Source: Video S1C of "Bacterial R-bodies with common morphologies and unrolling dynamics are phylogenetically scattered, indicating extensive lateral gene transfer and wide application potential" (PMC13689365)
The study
R-bodies are protein ribbons rolled into a spiral inside some gram-negative bacteria; in earlier work they could switch between rolled-up and extended forms when their chemical surroundings changed. The authors isolate R-bodies from several species and compare their shape, reb genes and response to acid, alkali or detergent.

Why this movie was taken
It belongs to a set of recordings of isolated R-bodies given a chemical trigger. These come from Caedimonas varicaedens, a bacterium living in the macronucleus of Paramecium caudatum; the trigger is alkali (0.5 M NaOH in the methods, added in equal volume to the sample between cover slips). Phase-contrast light microscopy, 40x oil objective, one panel, no fluorescent marker. Scale bar 10 µm. Recordings were made at 60 or 120 frames per second; which rate applies here, the playback speed and the frame at which NaOH was added are not stated, and no clock is printed. Video S1B has the same caption; how the two differ is not stated.

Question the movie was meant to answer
Does the shape or length of the isolated R-bodies change after alkali is added, and if so how, how fast and for how long?

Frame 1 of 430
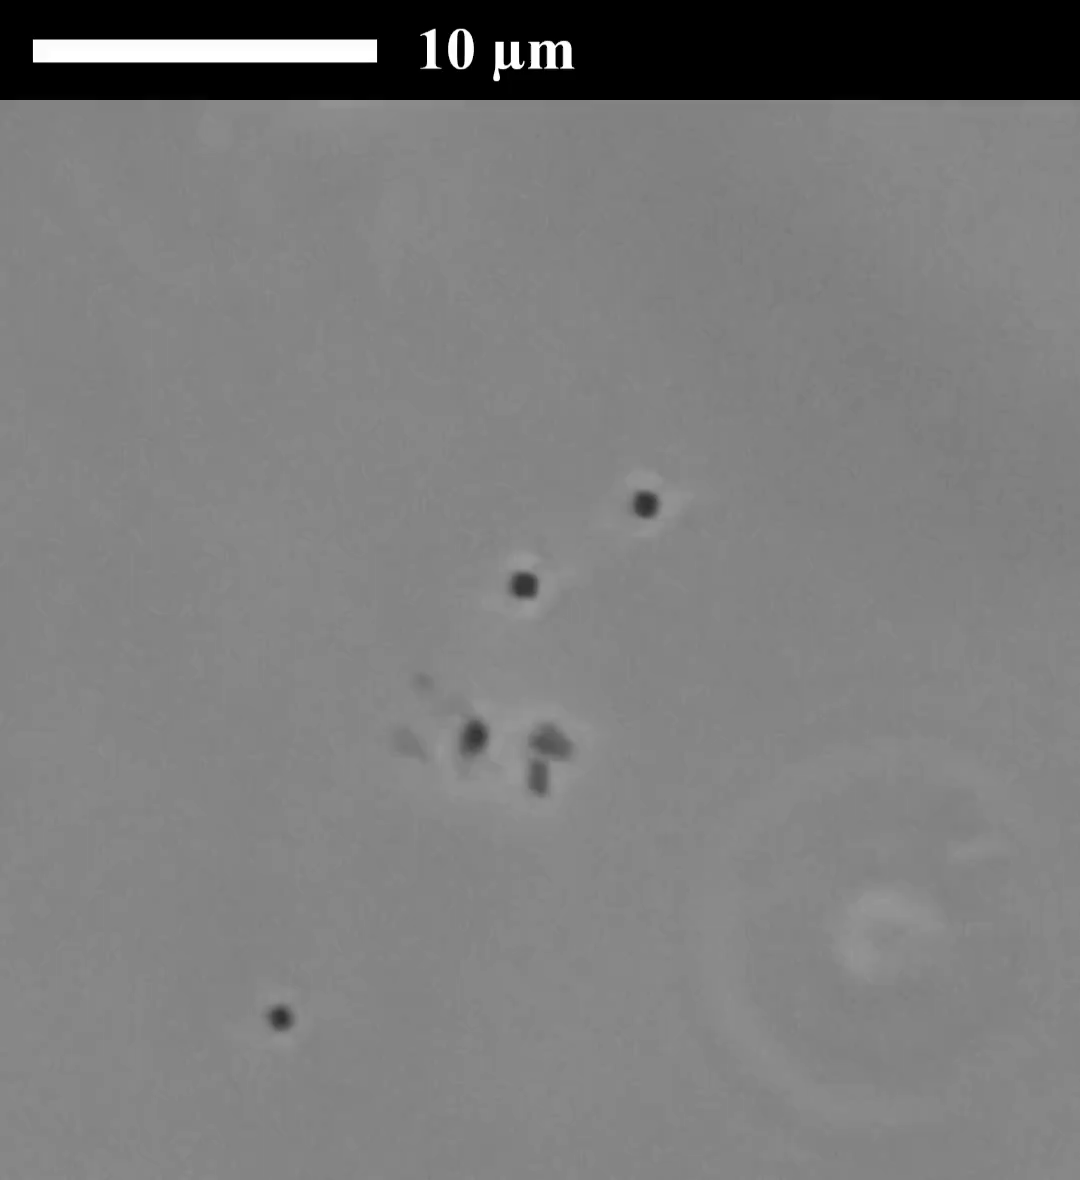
The system is purified R-bodies: long protein ribbons, built from small Reb proteins and wound into a tight hollow coil like a roll of tape. In *Caedimonas varicaedens* they form inside bacteria living in the *Paramecium* macronucleus. Types differ in how they open, from the outside or telescoping from the inside, and in what triggers them; those of *Caedibacter taeniospiralis* unroll below about pH 6.5 and reroll above pH 7 (PMC3583457). That motion needs no ATP, because the energy comes from a conformational change in the ribbon itself. In killer strains, extension in an acidic food vacuole of a sensitive paramecium is thought to breach the membrane and release toxin. Here there is no living cell, so the test is whether strong alkali alone changes the ribbon's packing, and whether any change reverses or ends in breakdown.

At this moment the R-bodies appear compact. Three isolated round rolls, about 0.6 to 0.7 µm across, are very dark in phase contrast, as expected for tightly packed protein. A loose cluster holds an equally dark but slightly oval body, about 1.0 by 0.75 µm, which may be a roll seen obliquely. A neighbouring rectangle, about 0.5 by 1 µm, is probably a roll seen from the side. Paler, irregular pieces nearby could be out-of-focus rolls, partly loosened ribbon or bacterial remnants. No extended ribbon or tube is evident, but this frame cannot show whether NaOH has already arrived.

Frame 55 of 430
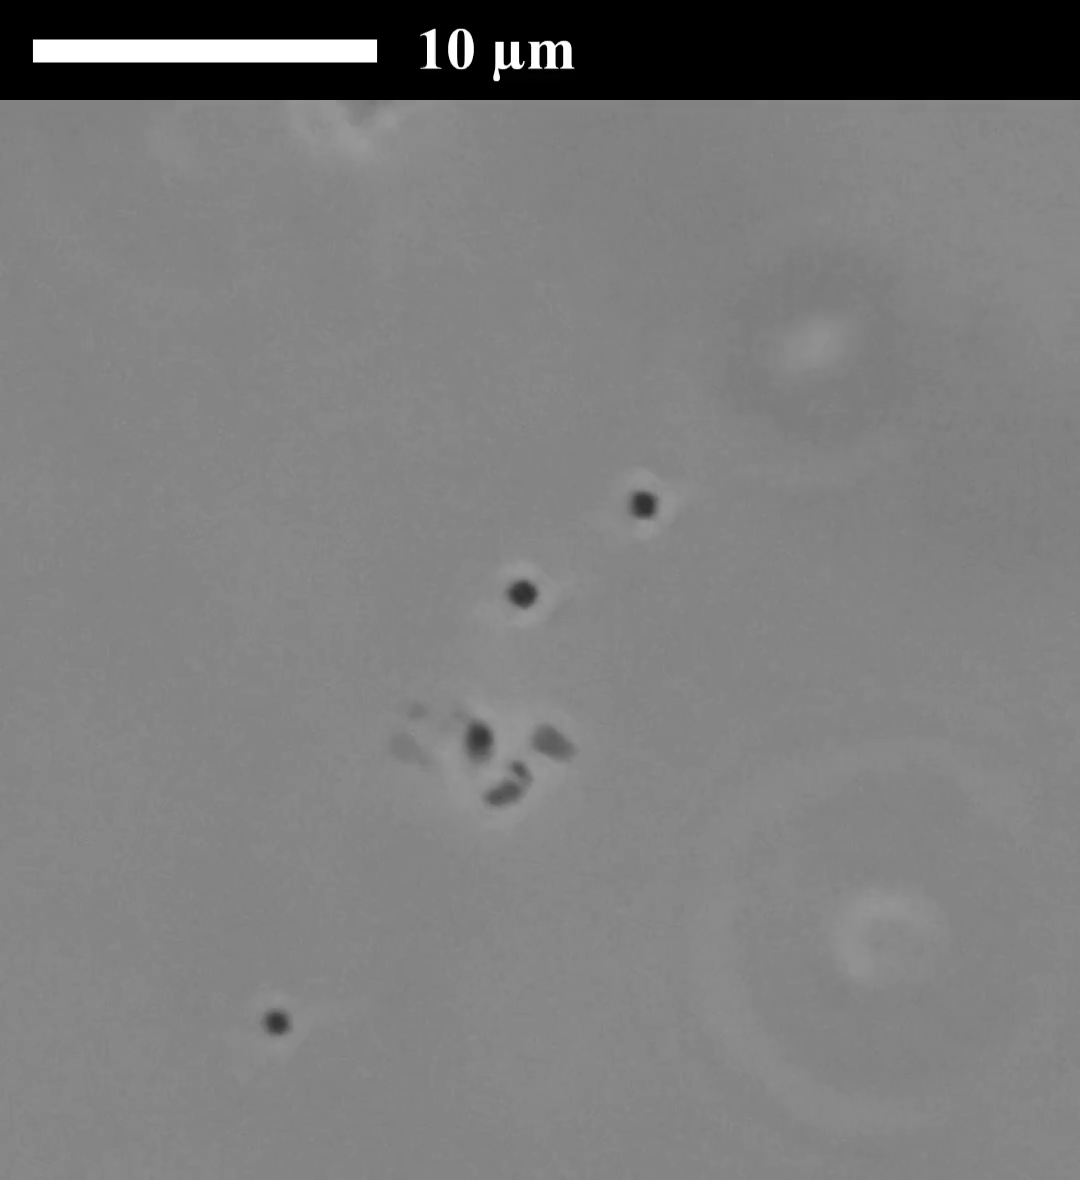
The compact R-bodies hold their coil: the three isolated ones stay about 0.6 to 0.7 µm across, almost equally dark, and shift by no more than about 0.3 µm. The dense oval body in the cluster also stays compact. Out-of-focus material drifts into the field meanwhile, so these rolls are probably resting on or stuck to the glass while fluid moves past. Either NaOH has not reached them or tightly rolled ribbon does not respond within these 54 frames, under a second at either possible recording rate if no frames were dropped.

The one clear change is in the cluster. The small rectangular body swings gradually toward the dense body, separates from its paler neighbour, and ends as a bent, two-part piece of roughly 1.5 µm. That weakens my reading of it as a single roll seen from the side. It may be two linked fragments, one previously hidden, turned by flow or Brownian motion. A ribbon starting to loosen is possible, but no smooth, lengthening tube has appeared.

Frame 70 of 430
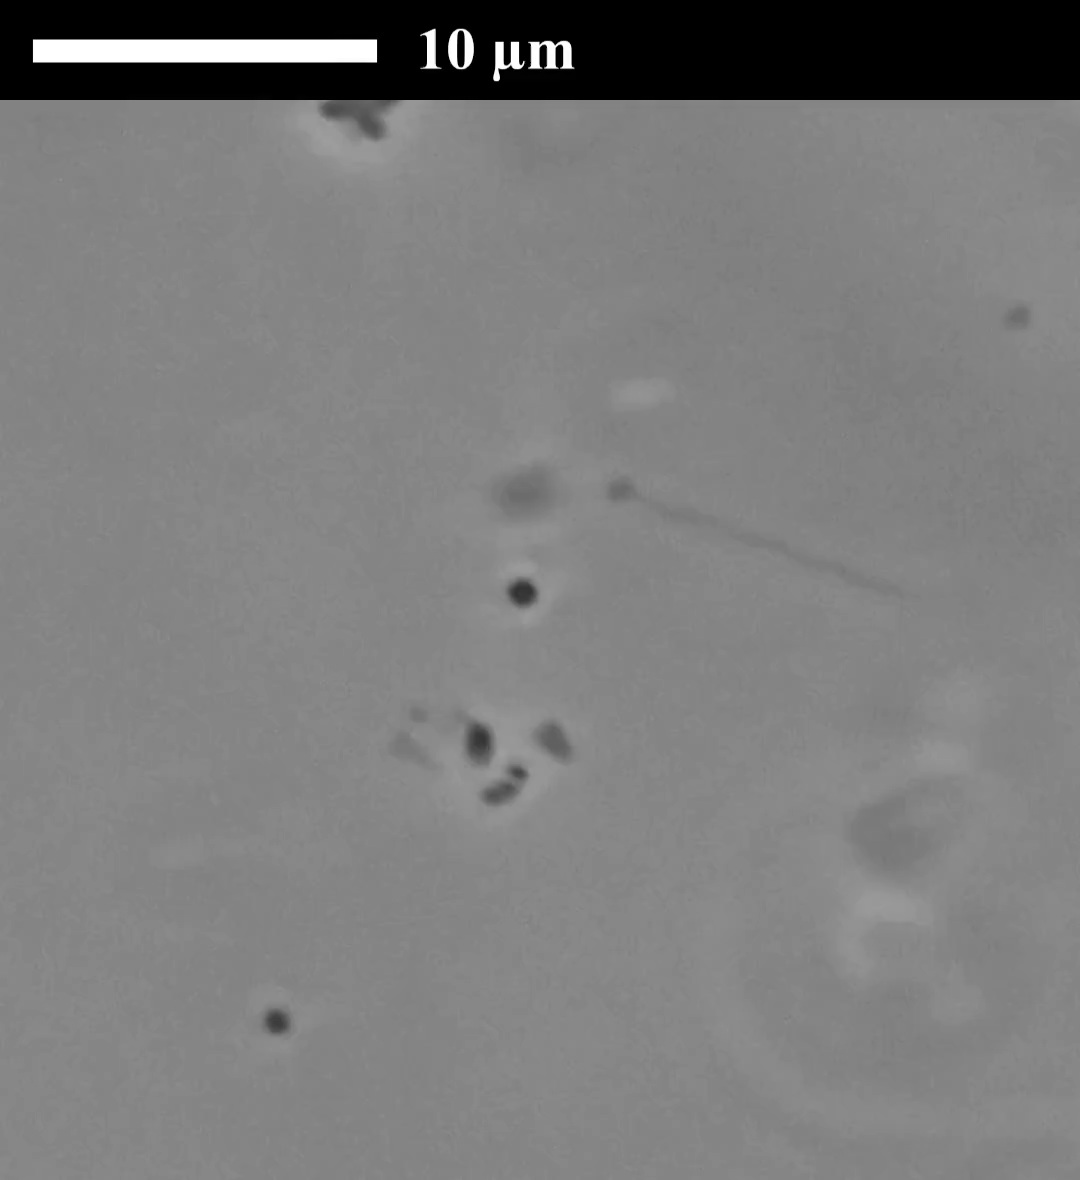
One R-body has now extended, the first clear response in the movie. The isolated roll farthest from the cluster is still a compact, dark disc at frame 66, trails a faint filament 7 to 8 µm long at frame 67, and reaches about 9 µm by frame 70. Most of the extension therefore fits within a single frame, at most about 17 ms at the slower possible recording rate, and it then slowed. A particle drifting past moves by even steps from frame to frame through this burst, so the jump is not explained by missing frames. Fluid moves roughly opposite to the growing tip, so drag is unlikely to have pulled it out. Coiled ribbon probably releases stored strain when alkali changes the charges between its protein layers.

A smaller, paler knob remains at one end and shifts about 0.8 µm, perhaps the part still rolled, although out-of-focus material could also look like this. The neighbouring roll about 4 µm away, the distant one and the cluster stay compact. They may have received less NaOH or have a higher threshold.

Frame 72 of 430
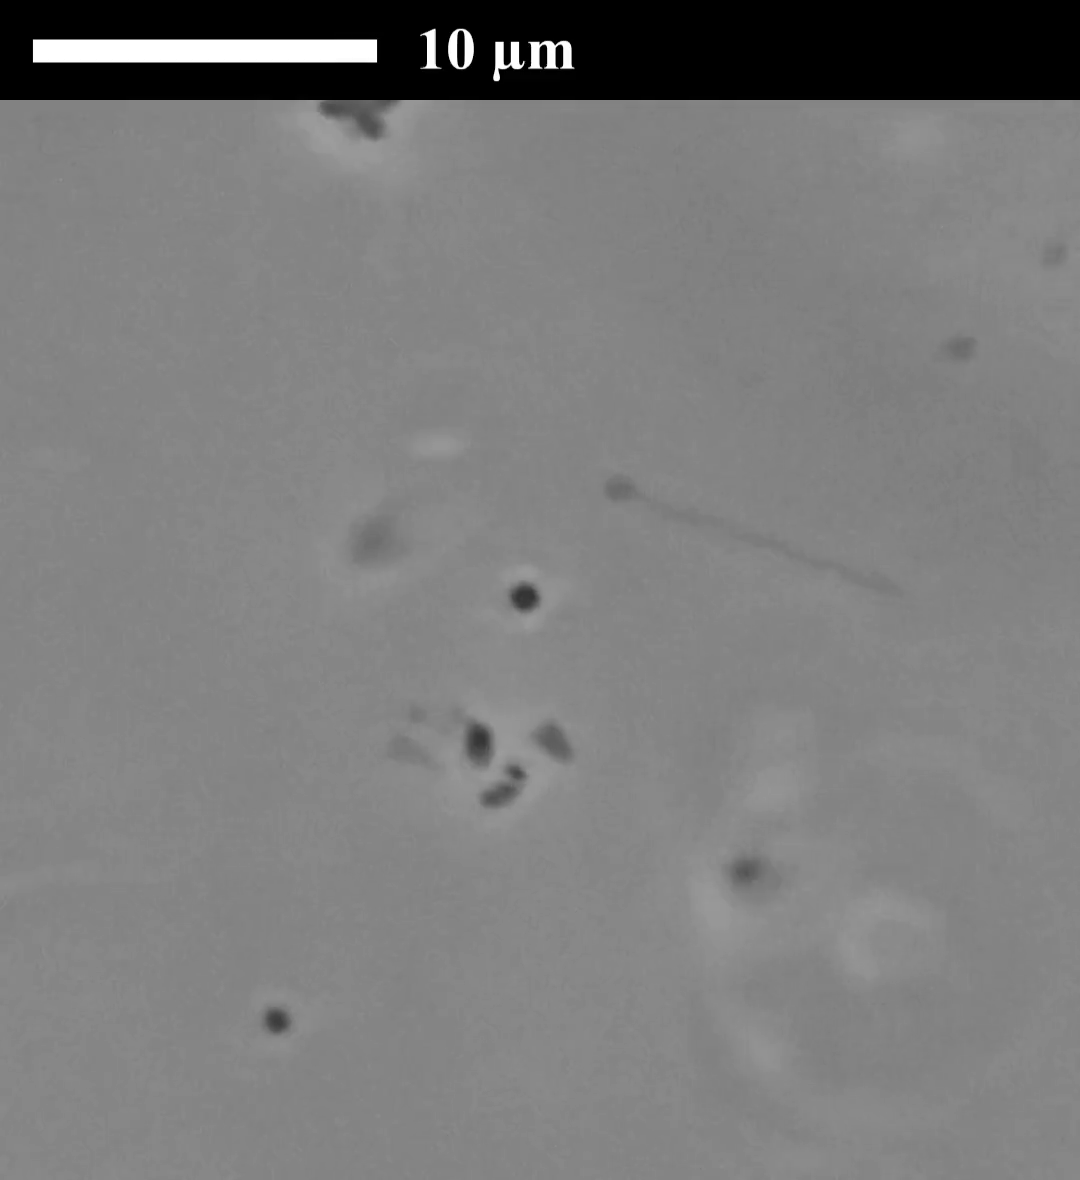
The extended R-body has nearly stopped changing: its filament stays about 9 µm long through these two frames, and a slight apparent shortening at the faint tip is within the uncertainty of locating that end. The fast release has therefore given way to a pause, probably because most of the strain in the coil is spent. The ribbon neither rewinds nor visibly dissolves, although two frames (17 to 33 ms if none were dropped) are too short to call the state stable.

Nearby out-of-focus material moves more than 4 µm while the filament keeps its line, its free tip still pointing against much of that flow. The ribbon is probably stiff, held to the glass, or in slower fluid near the surface. The pale knob persists in place, so it belongs to the R-body more likely than to passing debris, but whether it is unreleased coil remains unclear. The other compact rolls have not responded.

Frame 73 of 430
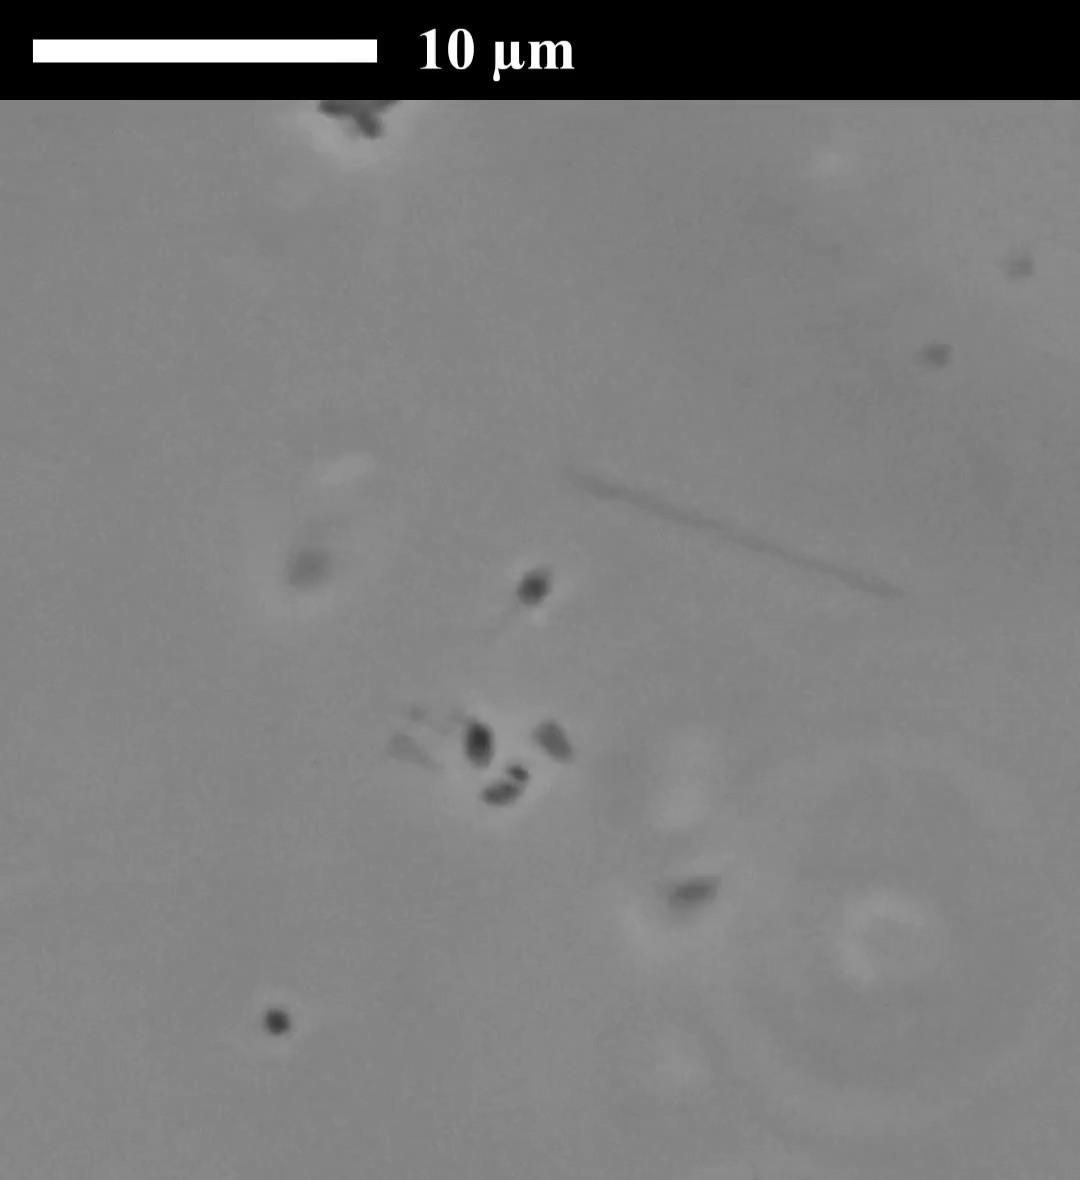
A second R-body is starting to extend while the first finishes releasing its coil. The roll about 4 µm from the filament, unchanged until now, becomes paler and oval within one frame (about 8 to 17 ms if none were dropped) and sends out a very faint tail roughly 1.5 µm long. Its dense body shifts about 0.4 µm away from the tail and against the fluid drift, so it is probably pushed by its own uncoiling rather than carried by flow.

In the first R-body, the pale knob is gone and the filament reaches about 10.4 µm, having lengthened at the knob's end while the other tip barely moved. This supports the knob being residual coil and corrects my earlier suggestion that the pause meant most strain was spent.

Drift runs from the first responder toward the second, so NaOH may be arriving with the fluid, although differing thresholds could also explain the order. The cluster and the distant roll remain compact.

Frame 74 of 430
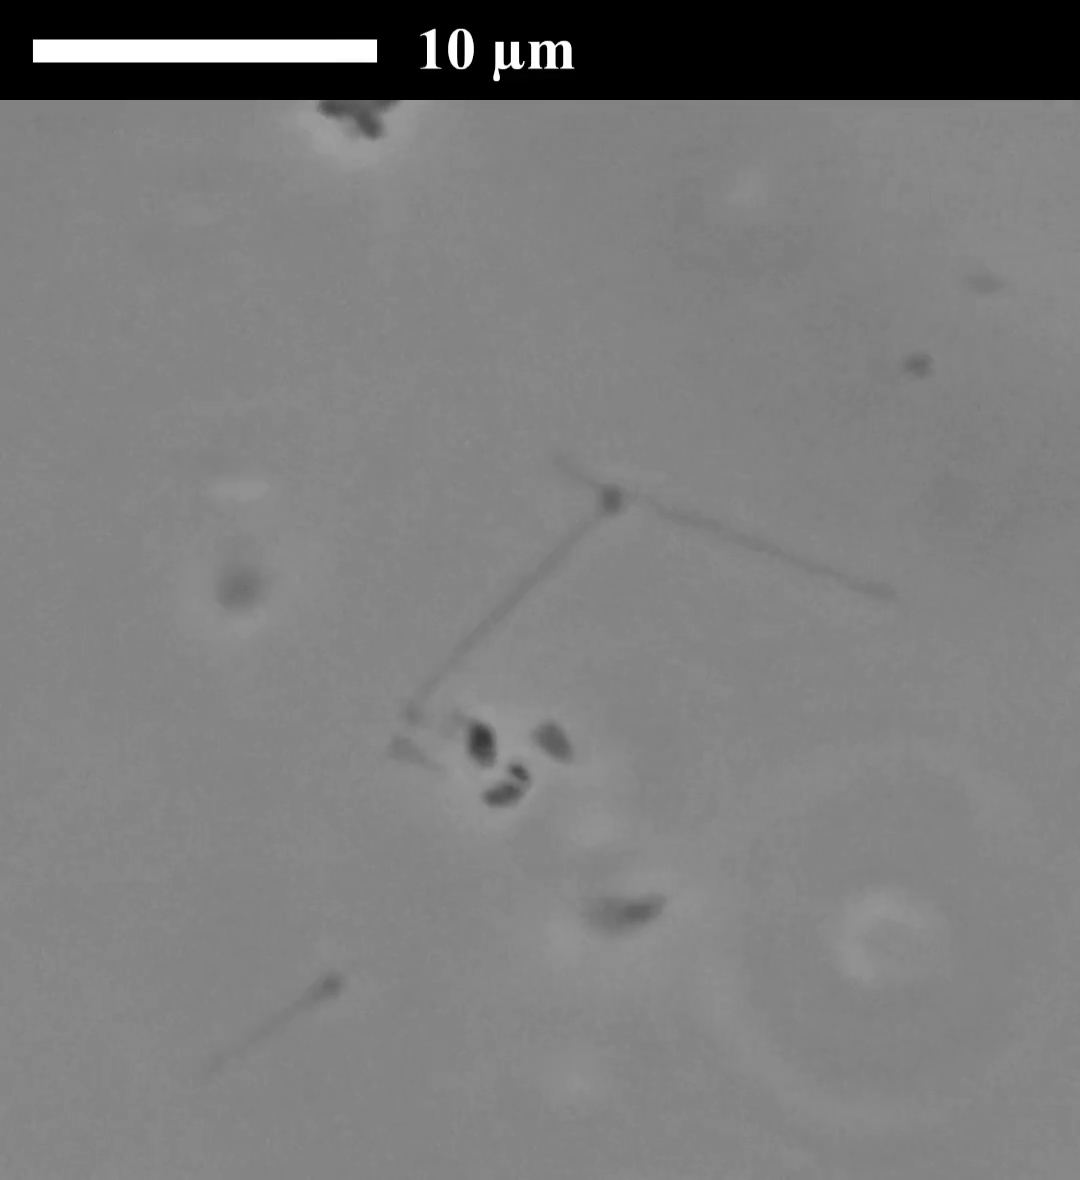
Two R-bodies are now releasing their coils at once, each in a burst of one frame (about 8 to 17 ms if none were dropped). The second lengthens from its faint 1.5 µm tail to about 8.4 µm, though its tip ends beside an older pale fragment. The distant roll, compact one frame earlier, reaches about 4.7 µm. Each keeps a smaller, paler knob at one end, probably coil still paying out ribbon.

Both knobs recoil against the drift while their tails advance the other way: the second's travels about 3.4 µm, and the third's about 2 µm against roughly 2.5 µm of tail. Such opposite movement in both supports release of strain stored within the coil, and shows that neither roll was firmly stuck to the glass, as I had suggested.

The first R-body stays near 10.5 µm, so its release is probably nearly complete. The second knob now overlaps it, perhaps without contact.

The order is hard to explain by NaOH carried in the fluid alone. The third roll lies about 11 µm downstream of the second, more than five frames away at the visible drift of about 2 µm per frame, yet it responds only one frame later, while the cluster between them stays compact. Faster flow at another depth, an oblique front or differing thresholds could account for this, and cluster members may not be intact R-bodies.

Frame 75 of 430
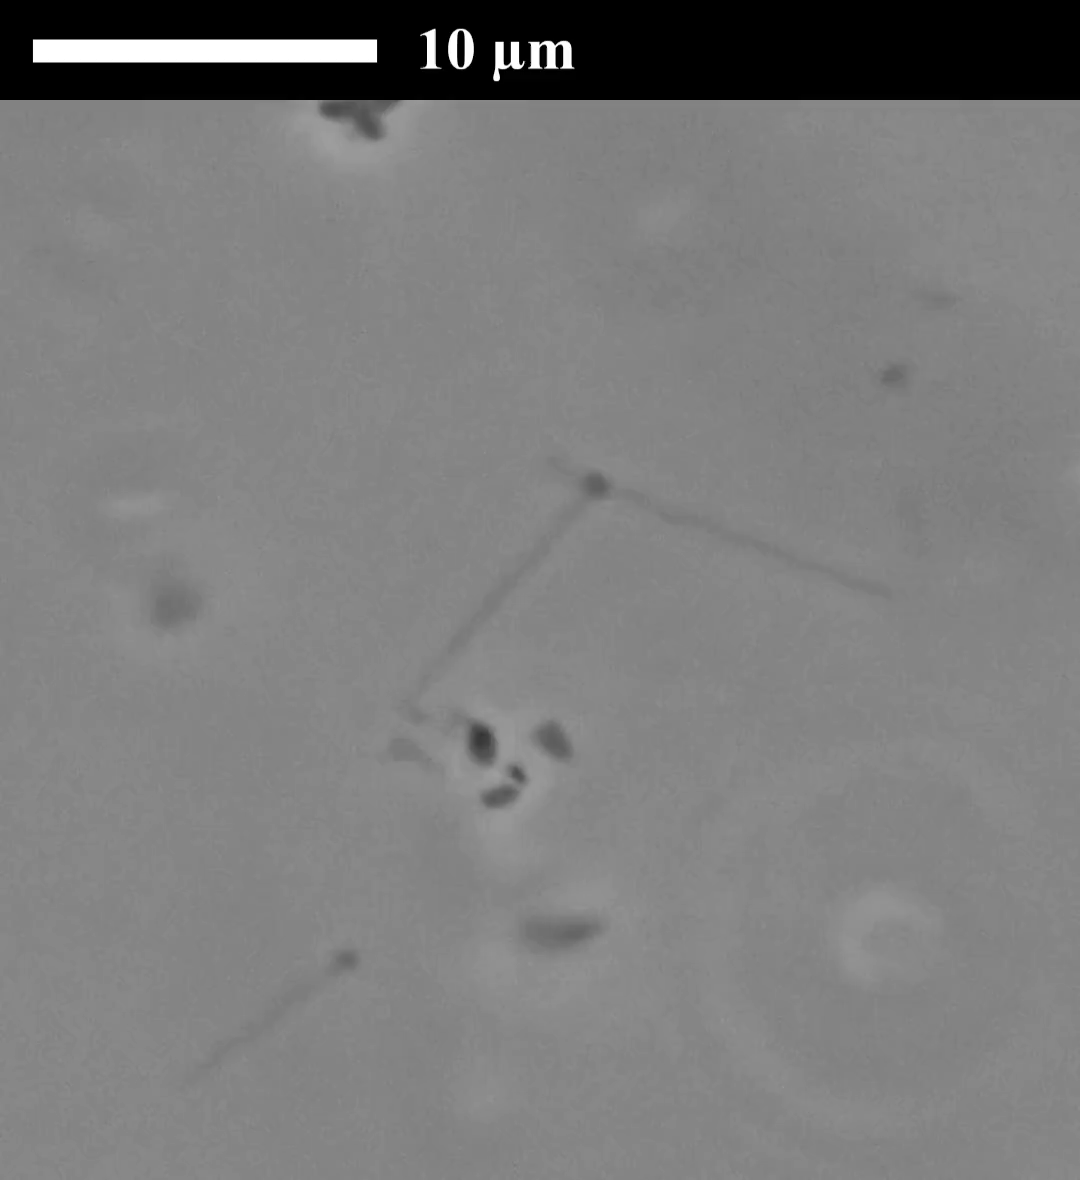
The third R-body, the distant one, is still releasing its coil, but far more slowly. It gains only about 1 µm in this frame, from roughly 4.7 to 5.7 µm, after producing nearly all its earlier length in a single frame. Its knob looks smaller and moves about 0.8 µm away from the tail while the faint tip advances a little the other way, so the remaining roll is probably still feeding out ribbon as its stored strain falls or drag on the lengthening ribbon grows.

The second R-body has paused at about 8.5 µm with its knob intact, much as the first did before its late gain, so it may still hold unreleased coil. It pivots a few degrees and shifts about 0.6 µm at the knob without lengthening, probably carried by flow or residual recoil. The knob still overlaps the first filament, which stays near 10.6 µm; contact remains unproven. The cluster stays compact, and nothing rewinds.

